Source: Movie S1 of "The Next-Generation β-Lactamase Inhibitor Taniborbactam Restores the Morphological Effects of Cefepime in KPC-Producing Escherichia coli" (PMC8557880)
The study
The authors use E. coli CDC-0001, a strain producing the KPC-3 carbapenemase, an enzyme that can hydrolyse β-lactam antibiotics. They combine cefepime, a cephalosporin that binds penicillin-binding proteins (enzymes of cell wall synthesis), with taniborbactam, and follow survival and cell shape.

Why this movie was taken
It follows individual live cells under the drug combination at three cefepime doses. Left panel, 1X MIC; middle, 2X MIC; right, 4X MIC (4, 8 and 16 µg/ml cefepime), each with 4 µg/ml taniborbactam. Log-phase cells lie under a nutrient agarose pad containing the same drugs, at room temperature. Phase microscopy with a 40x objective, no fluorescent marker: cells are dark on a grey background. One image every 3 min; the clock at top left of each panel (h:min after treatment) runs from 00:00 to about 08:00. No scale bar is visible.

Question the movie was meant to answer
What happens to the growth, division and shape of single cells over time under the combination, and does it differ with cefepime dose?

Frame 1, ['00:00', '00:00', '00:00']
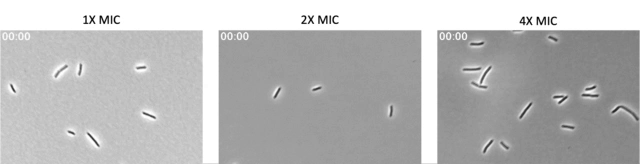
These E. coli grow as rods by inserting new peptidoglycan along the side wall, guided by the MreB elongation machinery with PBP2, and divide when the FtsZ ring recruits PBP3 to build the septum at midcell. Cefepime acylates penicillin-binding proteins. In E. coli generally, blocking PBP3 gives filaments, blocking PBP2 gives rounded cells, and blocking PBP1a/1b favours lysis. KPC-3 in the periplasm would normally hydrolyse much of the drug before it reached these targets. Taniborbactam should occupy the enzyme's active site, so the movie asks which wall-building step fails first once cefepime is protected, and whether dose matters.

At time zero the wall still holds its normal form: nearly all cells are slim, straight rods of even width, without bulges. Their range of lengths fits an unsynchronised log-phase culture, and a midcell notch in some, clearest in the long pair at 1X, marks septation under way or just completed. Most cells are phase-dark, so their dense cytoplasm is intact; two at 1X are paler, either from lost contents or from lying slightly out of focus. The 4X field starts with more cells, some already long, including a bent chain or filament at its edge, so later lengths must be judged against each cell's own start.

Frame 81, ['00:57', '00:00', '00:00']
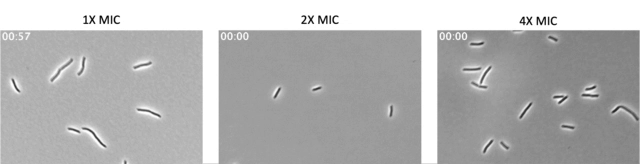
At 1X, the cells keep building side wall but complete no visible division. Each rod elongates steadily from the first minutes, most reaching roughly 1.6 to 1.8 times their starting length by 57 min and the shortest isolated rod nearly doubling, while no cell widens, bulges or lyses. MreB-guided elongation with PBP2 is therefore still working, so cefepime has not stopped growth or biomass synthesis. The notched pair lengthens on both sides of its kink without its halves parting, and the long rod near the short one grows and bends without splitting. This fits early PBP3 inhibition, but most cells have not completed a mass doubling at room temperature, so some may simply not be due to divide.

The two paler cells grow like the rest, so lost contents was the wrong alternative; focus is the likelier cause. The 2X and 4X clocks still read 00:00, so those unchanged cells say nothing yet about dose.

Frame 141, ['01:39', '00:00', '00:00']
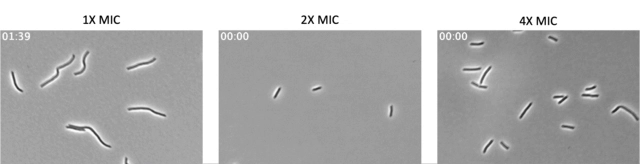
At 1X, the cells have now outgrown a normal division cycle without dividing, which strengthens the case for a septation block. Every measurable cell lengthens by about another 1.6-fold in 42 min, to roughly 2.4 to 3.3 times its starting length, yet none shows a new constriction or splits. The timing caveat from the last note therefore weakens. PBP3 is the likeliest target, though the movie shows only the division failure, not which protein is bound.

Elongation has not slowed. The isolated filament adds length faster late in the interval than early, as expected if wall is inserted along the whole growing cylinder. Its even width implies that PBP2 and MreB still work. Filaments curve, probably because growing ends meet resistance from the agarose.

The notched pair's kink sharpens into an offset, so its halves may have been separate cells already. The short cell grows alongside its long neighbour, so they overlap rather than join. 2X and 4X remain at 00:00.

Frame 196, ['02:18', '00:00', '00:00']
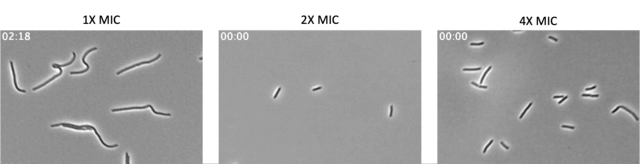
At 1X, the cells go on filamenting at an almost unchanged relative rate. The isolated filament and its straighter neighbour lengthen about 1.6-fold in 39 min, reaching roughly 4.4 and 5.2 times their starting length, or more than two doublings without a visible division. Cefepime has therefore not yet limited the supply of wall precursors or side-wall insertion. The even, narrow width still argues against major PBP2 inhibition, and the absence of bulges or lysis means the wall is still bearing turgor.

The isolated filament supports the resistance explanation for bending. One end advances far while the other barely moves, and the bend between them sharpens, most of all in the last 9 min. Wall added along a partly held cell probably makes it buckle. A weak point at a stalled septum could help set the bend's position, but no constriction shows there. The notched pair's junction folds into a tight hook, which may be buckling or two cell ends sliding past each other.

2X and 4X remain at 00:00.

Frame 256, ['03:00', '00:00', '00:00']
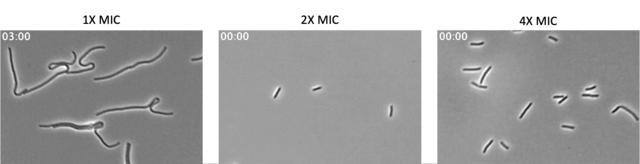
At 1X, the filaments keep elongating, and growth against resistance now folds them. In 42 min the straighter neighbour lengthens about 1.7-fold, its earlier relative rate, and the isolated filament about 1.5-fold, a little slower than before. They reach roughly nine and six and a half times their starting length, still with no visible division. Side-wall synthesis therefore continues while septation remains blocked.

The isolated filament supports the buckling explanation. Its short arm's tip barely moves while the bend between the arms tightens steadily, and by about 02:51 it closes into a hairpin whose sides nearly touch. Wall inserted along a partly held cell probably feeds this loop. The hairpin's tip is rounded and continuous, which weakens the idea of a stalled septum acting as a hinge. A lone cell can evidently form such a loop, so the notched pair's similar fold need not be two sliding ends.

The envelope tolerates this strain: width stays even and no bulge or lysis appears. 2X and 4X remain at 00:00.

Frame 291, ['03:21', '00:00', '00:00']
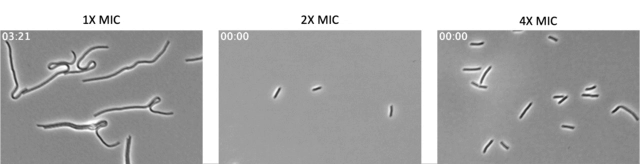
At 1X, the filaments no longer grow in step: some keep building side wall while the hairpin filament nearly stalls. Its straighter neighbour lengthens about 1.2-fold in 21 min, both ends advancing fairly steadily, perhaps slightly slower than before. The hairpin filament's long-arm tip creeps forward mainly in the first few minutes, and its short arm and fold hardly move. It remains dark and even in width, so it has not visibly lost its contents. Local wall damage, declining metabolism or mechanical confinement could each explain the arrest; growth hidden out of focus is also possible.

In the looped group, one filament's open hook closes by about 03:09 and then changes little, while its free end still advances slightly. Continued wall insertion along a held cell probably drove this folding too. No cell visibly divides, bulges or lyses, so failed septation now coexists with uneven elongation under the same dose. 2X and 4X remain at 00:00.

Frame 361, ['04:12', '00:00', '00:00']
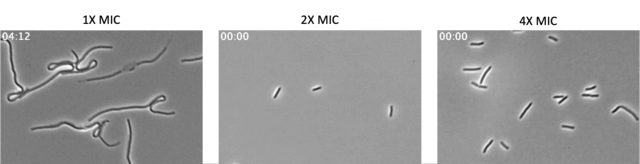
At 1X, the envelope now fails in some filaments, so the division block turns lethal while other cells keep growing. Between 03:24 and 03:27 a dark grey swelling several cell widths across balloons beside the fold of the paired filaments. The folded partner's free arm loses much of its phase halo in the same 3 min, so that cell is already losing dense contents. By 03:39 the swelling has burst, leaving a faint trace and the dull curved arm, as expected when the wall yields locally to turgor.

From about 03:33 to 03:42, narrow pale gaps cross several filaments while both sides stay dark and aligned, then close. Cytoplasm probably drew back briefly at unfinished septa. The straighter filament stops lengthening from about 03:27 to 03:45, then grows again and buckles more sharply. It ruptures between 03:51 and 03:54 where one of these gaps had been; both arms turn pale and the kink relaxes, consistent with lost turgor. A weak septal site is therefore likelier than bending stress alone. Spreading PBP inhibition, including PBP1a/1b, is possible but not shown.

Survivors still insert side wall: the remaining partner folds into a loop, and the hairpin filament resumes elongation after about 03:54. Two filaments pausing and restarting at similar times makes permanent local damage unlikely as the cause of the pause. 2X and 4X remain at 00:00.

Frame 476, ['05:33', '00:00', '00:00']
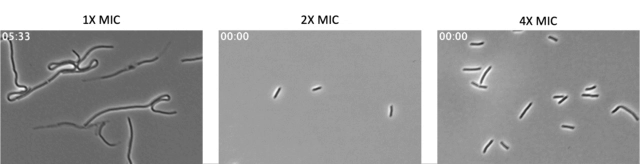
At 1X, lysis spreads to the looped survivor, and the remaining filaments have nearly stopped elongating. Between 04:27 and 04:30 the survivor abruptly pales and its tight loop collapses, as expected when the wall breaches, turgor drops and cytoplasm escapes. The curved arm beyond the loop does not change, because it belongs to the partner that burst earlier. It lost its bright halo when that swelling formed, so it is condensed residue rather than a living compartment.

In the filament that burst near its bends, residual dense contents draw back from both poles toward the break, leaving faint envelope tips. Cytoplasm probably shrinks away from a wall that no longer holds pressure.

The hairpin filament's tip advances briefly, then nearly halts after about 04:51, and other intact cells barely lengthen. Confinement alone is unlikely to stop them all; drug damage or declining metabolism could. From about 05:12 a narrow gap interrupts one long filament while both sides stay dark. It could be late separation, but similar gaps closed within minutes earlier, so a local withdrawal of cytoplasm at an unfinished septum is at least as likely. 2X and 4X remain at 00:00.

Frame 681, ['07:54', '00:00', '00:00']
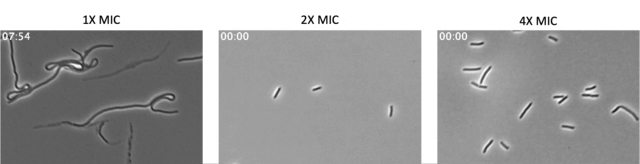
At 1X, lysis claims another filament while the intact survivors still add a little wall. The lower filament, uniformly dark at 05:51, is pale and broken into irregular segments by 05:54. Its envelope therefore failed within about 3 min, probably by losing turgor and much of its cytoplasm.

The filament that burst near 03:54 dies in stages. In the same 3 min, its retracted residual contents spread back to its poles. Its inner membrane may finally have leaked, but two cells changing together could also share a trigger, such as an osmotic or mechanical shift in the pad. It then holds this grey content until after 07:30, when it fades to a ghost, suggesting a further envelope breach. In the curved arm of the first burst cell, the condensed residue slowly draws away from the free end.

The gap in the long filament closes by 05:48. Two more gaps cross the hairpin filament at 07:45 and are gone by 07:54. These gaps are therefore reversible, which argues against late separation. The hairpin filament's tip and fold creep outward, mostly after 06:39, and the looped group coils further, so elongation has slowed greatly rather than stopped. 2X and 4X remain at 00:00.

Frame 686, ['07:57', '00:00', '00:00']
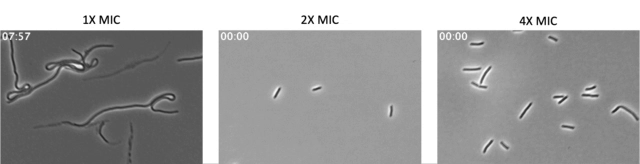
At 1X, the cells do not visibly change in these 3 min: no filament measurably lengthens, divides, bulges or lyses. That is too short to show growth at the survivors' slowed rate, so it does not prove complete arrest.

By nearly 8 h, one dose has left two states side by side. Intact filaments, including the hairpin and looped cells, stay dark and even in width, so their envelopes still hold dense cytoplasm. Lysed cells remain as pale ghosts or fragments and show no recovery. Where the pale ghost of the looped survivor meets the hairpin filament's end, the dark part keeps its contrast, as expected of two cells that began apart, only touch and share no cytoplasm.

Intact shape does not establish that the survivors could divide if the drugs were removed. 2X and 4X remain at 00:00, so the dose question is still open.

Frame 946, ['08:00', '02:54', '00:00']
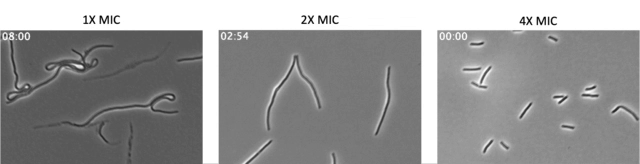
At 2X, the cells now show the same first response as at 1X: side-wall synthesis runs on while division fails. The three followed rods reach roughly six times their starting length by 02:54, about two and a half doublings, and none visibly constricts or splits. They double in about 65 to 70 min, within or close to the roughly 60 to 70 min at 1X, so doubling cefepime has not measurably slowed elongation in these few cells. Relative growth stays about constant, and no cell widens or bulges. PBP3 therefore remains the likeliest early target, while PBP2 still supports a rod shape.

These filaments bend only gently and fold into no hairpins. Two of the three pivot markedly in the first two hours, so they are probably held more loosely, which fits mechanical resistance, rather than dose, as the cause of the tighter 1X loops. The two that meet at an apex began apart and are touching, not joined.

No lysis appears yet, but the first 1X burst came only by 03:39. 1X has ended at 08:00, and 4X remains at 00:00.

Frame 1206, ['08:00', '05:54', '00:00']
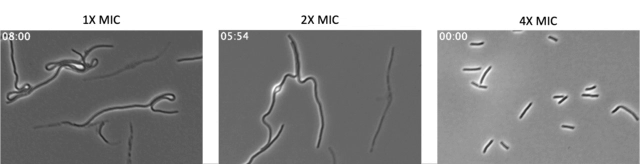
At 2X, the division block now leads to local wall failure and, much later, lysis. By 03:24 the isolated filament has a swelling near midcell and its left neighbour a smaller one; the first enlarges by 03:54 while both arms remain narrow. Cell wall synthesis there probably became unbalanced at a stalled septal site. In other β-lactam work, rapid lysis needs an assembled division machinery, and PBP3-blocked cells often bulge before lysing (PMC7082316). PBP1a/1b inhibition could also weaken the wall, but a swelling confined to one site argues against uniform loss of PBP2 function.

The filament lengthens about 1.6-fold by 03:54, then stalls for more than an hour with its swelling almost unchanged. Between 05:18 and 05:21 both arms abruptly pale and faint material lies beside the swelling, so the breach probably opened there and drained one shared cytoplasm. It came nearly 2 h after the swelling first showed.

A short filament end at the lower edge pales even earlier, between 05:09 and 05:12, without a visible bulge. The bulged left neighbour stays dark through 05:54. The paired filaments slow after about 04:00, though continued wall insertion still sharpens their bends. So few cells cannot show a dose effect on lysis time.

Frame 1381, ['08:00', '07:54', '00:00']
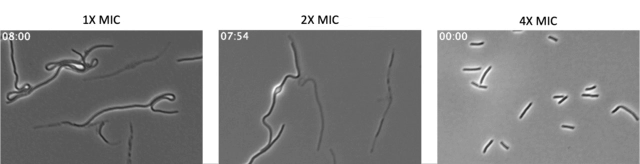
At 2X, lysis now takes a second long filament, this time with no visible bulge to announce it. The right-hand partner of the touching pair stays dark through 07:06, its fold deepening slightly, so a little wall was probably still being added. By 07:15 it has paled along its whole length, then fades further while keeping its curved outline. The envelope therefore leaked in one shared cytoplasm while the wall tube largely held its shape. The breach may lie along the upper stretch, which thins to a single width as this cell pales, showing that both partners ran side by side there.

The left partner, bulged since about 03:24, remains dark at 07:54. A swelling thus marks local wall weakness but does not predict which cell bursts first.

In the filament that lysed earlier, the grey residue breaks into dense segments separated by gaps from about 06:00, which then sharpen, probably as leftover cytoplasm condenses inside the dead envelope. 4X remains at 00:00.

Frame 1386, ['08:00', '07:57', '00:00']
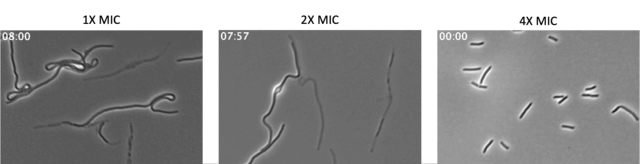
At 2X, the cells do not visibly change in these 3 min: no filament measurably lengthens, divides, bulges further or lyses. The interval is too short to prove that growth has stopped in the intact cells. The bulged left partner stays dark, so its weakened wall still holds dense cytoplasm about four and a half hours after swelling appeared in this field.

In the filament that burst first, the dense segments keep their number, length and spacing, and the faint material beside the breach is still there. The segments are therefore settled rather than rapidly moving, which fits condensed residue in a dead envelope. They are unlikely to be surviving sealed compartments, because they emerged from evenly pale contents.

By nearly 8 h, 2X has thus reached the same mix as 1X, intact undivided filaments beside lysed ones, with no sign of recovery. 4X remains at 00:00.

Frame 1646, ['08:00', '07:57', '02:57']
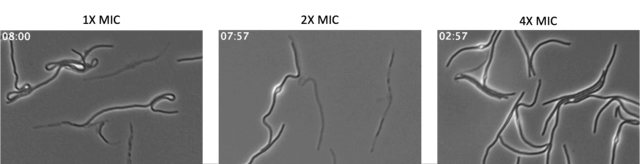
At 4X, the cells first repeat the lower-dose response, then show envelope damage sooner. Side-wall synthesis runs on: the isolated rod near the field's centre grows about 3.2-fold by 02:00 and further by 02:57, doubling in roughly 70 min, in step with 1X and 2X and without widening. Most filaments show no new constriction, again fitting early PBP3 inhibition. The exception is a rod already notched at midcell at time zero: its halves become offset by 01:00, then slide alongside each other, so its septum was probably nearly complete before the drug acted.

From about 02:15 a small swelling appears in the filament that joins the triangular group from above, and it grows by 02:57 while the arms stay dark. Further local defects appear in one side of the triangle and in a filament near the field's edge by about 02:33, and in the central filament by 02:51. Between 02:51 and 02:54 another side of the triangle fades to grey, so its cytoplasm has escaped. The wall is yielding locally in several cells at once. Swelling starts about an hour, and lysis about 45 min, before the first seen at lower doses. That suggests a dose effect, but this field has more cells in which to catch an early failure.

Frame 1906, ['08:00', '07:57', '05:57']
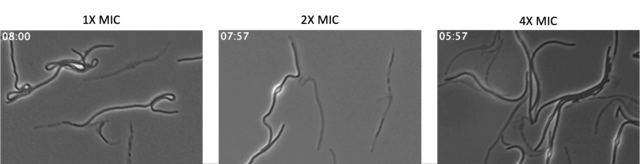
At 4X, side-wall growth gives way to stall, then a wave of lysis. The adhering filaments lengthen and slide alongside one another until about 04:30, then their tips barely advance, still without visible division. The timing resembles the slowdown at lower doses, but the first bursts come before it, so envelope failure does not require growth to stop first.

Near the field's edge a dark swelling several cell widths across balloons by 03:39. By 03:54 it is gone and a long filament leading to it is pale, as expected if turgor burst the wall there. A lower arc pales by 04:09, and the triangle's vertical side fades between 04:09 and 04:18 with only a small local defect. The filament above the triangle behaves differently: its swelling enlarges sharply by 04:30 while its arms stay dark, then it bursts between 04:48 and 04:51, more than 2 h after the swelling first showed. A swelling can therefore break within minutes or hold for hours.

Between 05:06 and 05:12 a filament in the adhering bundle breaks into fragments, with a rounded remnant beside it. From 05:42 to 05:57 several more pale, first the central filament, then one of a closely paired couple at 05:51; its partner stays dark, so they share neither cytoplasm nor timing of death. Intact filaments remain, and this crowded field cannot yield a fair comparison of rates.

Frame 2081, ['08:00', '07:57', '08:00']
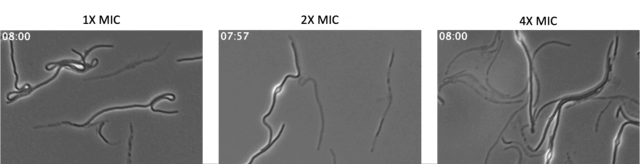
At 4X, lysis claims more filaments, yet some intact cells persist to 8 h. The long curved filament beside the vertical pair, dark at 06:12, is pale along its full length by 06:15. Its envelope therefore failed within about 3 min in a shared cytoplasm, without an obvious bulge. Separate faint tracks now lie side by side there: this cell and the partner that had lysed about 25 min earlier, so even adhering neighbours die independently. A short curved cell below pales much later, between 07:51 and 08:00, while the arc beside the vertical pair loses contrast gradually, suggesting slower leakage.

Older ghosts stay in place while their residue settles into segments with gaps, as at 2X. Dark survivors, including cells bordering swellings, barely lengthen and show no clear division.

All three doses thus give filamentation, slowed growth, then patchy lysis, consistent with early PBP3 inhibition followed by wall failure. Damage appeared earliest and looks most widespread at 4X, but the crowded field and few cells leave a dose effect suggestive, and survivors' viability untested.

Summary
These E. coli elongate by inserting wall along their sides and divide by building a septum, for which PBP3 is essential. Taniborbactam presumably shields cefepime from KPC-3, and cefepime then stops septation first. In all three fields, short rods lengthen without widening or clear new division, doubling in about 60 to 70 min. By about 3 h they reach six to nine times their starting length where I could follow them (1X and 2X). This fits PBP3 inhibition with MreB and PBP2 still working. Growth against agarose or neighbours probably folds some filaments.

The wall then fails locally in some cells. Swellings appear by 03:27 at 1X, 03:24 at 2X and about 02:15 at 4X. The first lysis comes by 03:39 at 1X, 05:12 at 2X and 02:54 at 4X, where several more cells burst or pale between 03:48 and 06:15. Elongation nearly stops in intact cells between about 4 and 5 h. By 8 h, pale ghosts lie beside dark, undivided filaments at every dose.

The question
The movie answers the first part clearly: cells keep growing but stop dividing, become filaments, slow, and many then lyse. Compare 1X at 00:00, 03:00 and 07:54, 2X at 00:00 and 07:54, and 4X at 00:00 and 08:00.

It answers the dose part only partly. Early elongation and filamentation look alike at all doses. Damage starts earliest at 4X. In the companion low-magnification 1X movie, none of some 60 cells is clearly lysed by 03:30, which supports the earlier onset at 4X, but each dose is one field, 2X has few cells and 4X is crowded. The companion single-drug movies supply controls. Cells in taniborbactam alone divide normally, and cells in cefepime alone at 4 µg/ml divide and cover the field. At 8 µg/ml alone they still multiply as elongated cells, while at 16 µg/ml alone they already filament, mostly without lysing. Taniborbactam therefore clearly drives the 1X and 2X response; at 4X cefepime alone could explain filamentation but not the widespread lysis. The movie does not show which PBP is bound or whether dark survivors remain viable.

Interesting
1. Elongation nearly stops in intact filaments at about 4 to 5 h at every dose. Nutrient or oxygen limits under the pad are unlikely to be the main cause, because colonies in taniborbactam alone keep expanding to 8 h. Drug damage or a limit of very long cells is likelier. I am fairly sure of the slowing, unsure of the cause. Fluorescent D-amino acid labelling of new wall would show whether synthesis itself stops.

2. Swellings last for very different times and do not predict which cell bursts first. One at 1X bursts in about 10 min, one at 2X holds for nearly 2 h, and another 2X swelling survives past 07:54 while its unbulged partner pales by 07:15. With cephalexin, swelling to lysis usually takes minutes (PMC8372035). Cells may differ in wall repair or drug exposure. FtsZ-GFP with a membrane-impermeant dye could test whether bulges mark stalled septa and when they leak.

3. Narrow gaps open across 1X filaments and close again within minutes to about half an hour, and one filament later breaks where a gap had been. They may be cytoplasm drawing back at unfinished septa; this is tentative. Death also appears staged: in one 1X filament, contents retract from the poles, spread back between 05:51 and 05:54, then fade after 07:30. Membrane and cytoplasmic fluorescent markers would show what separates, and in what order.

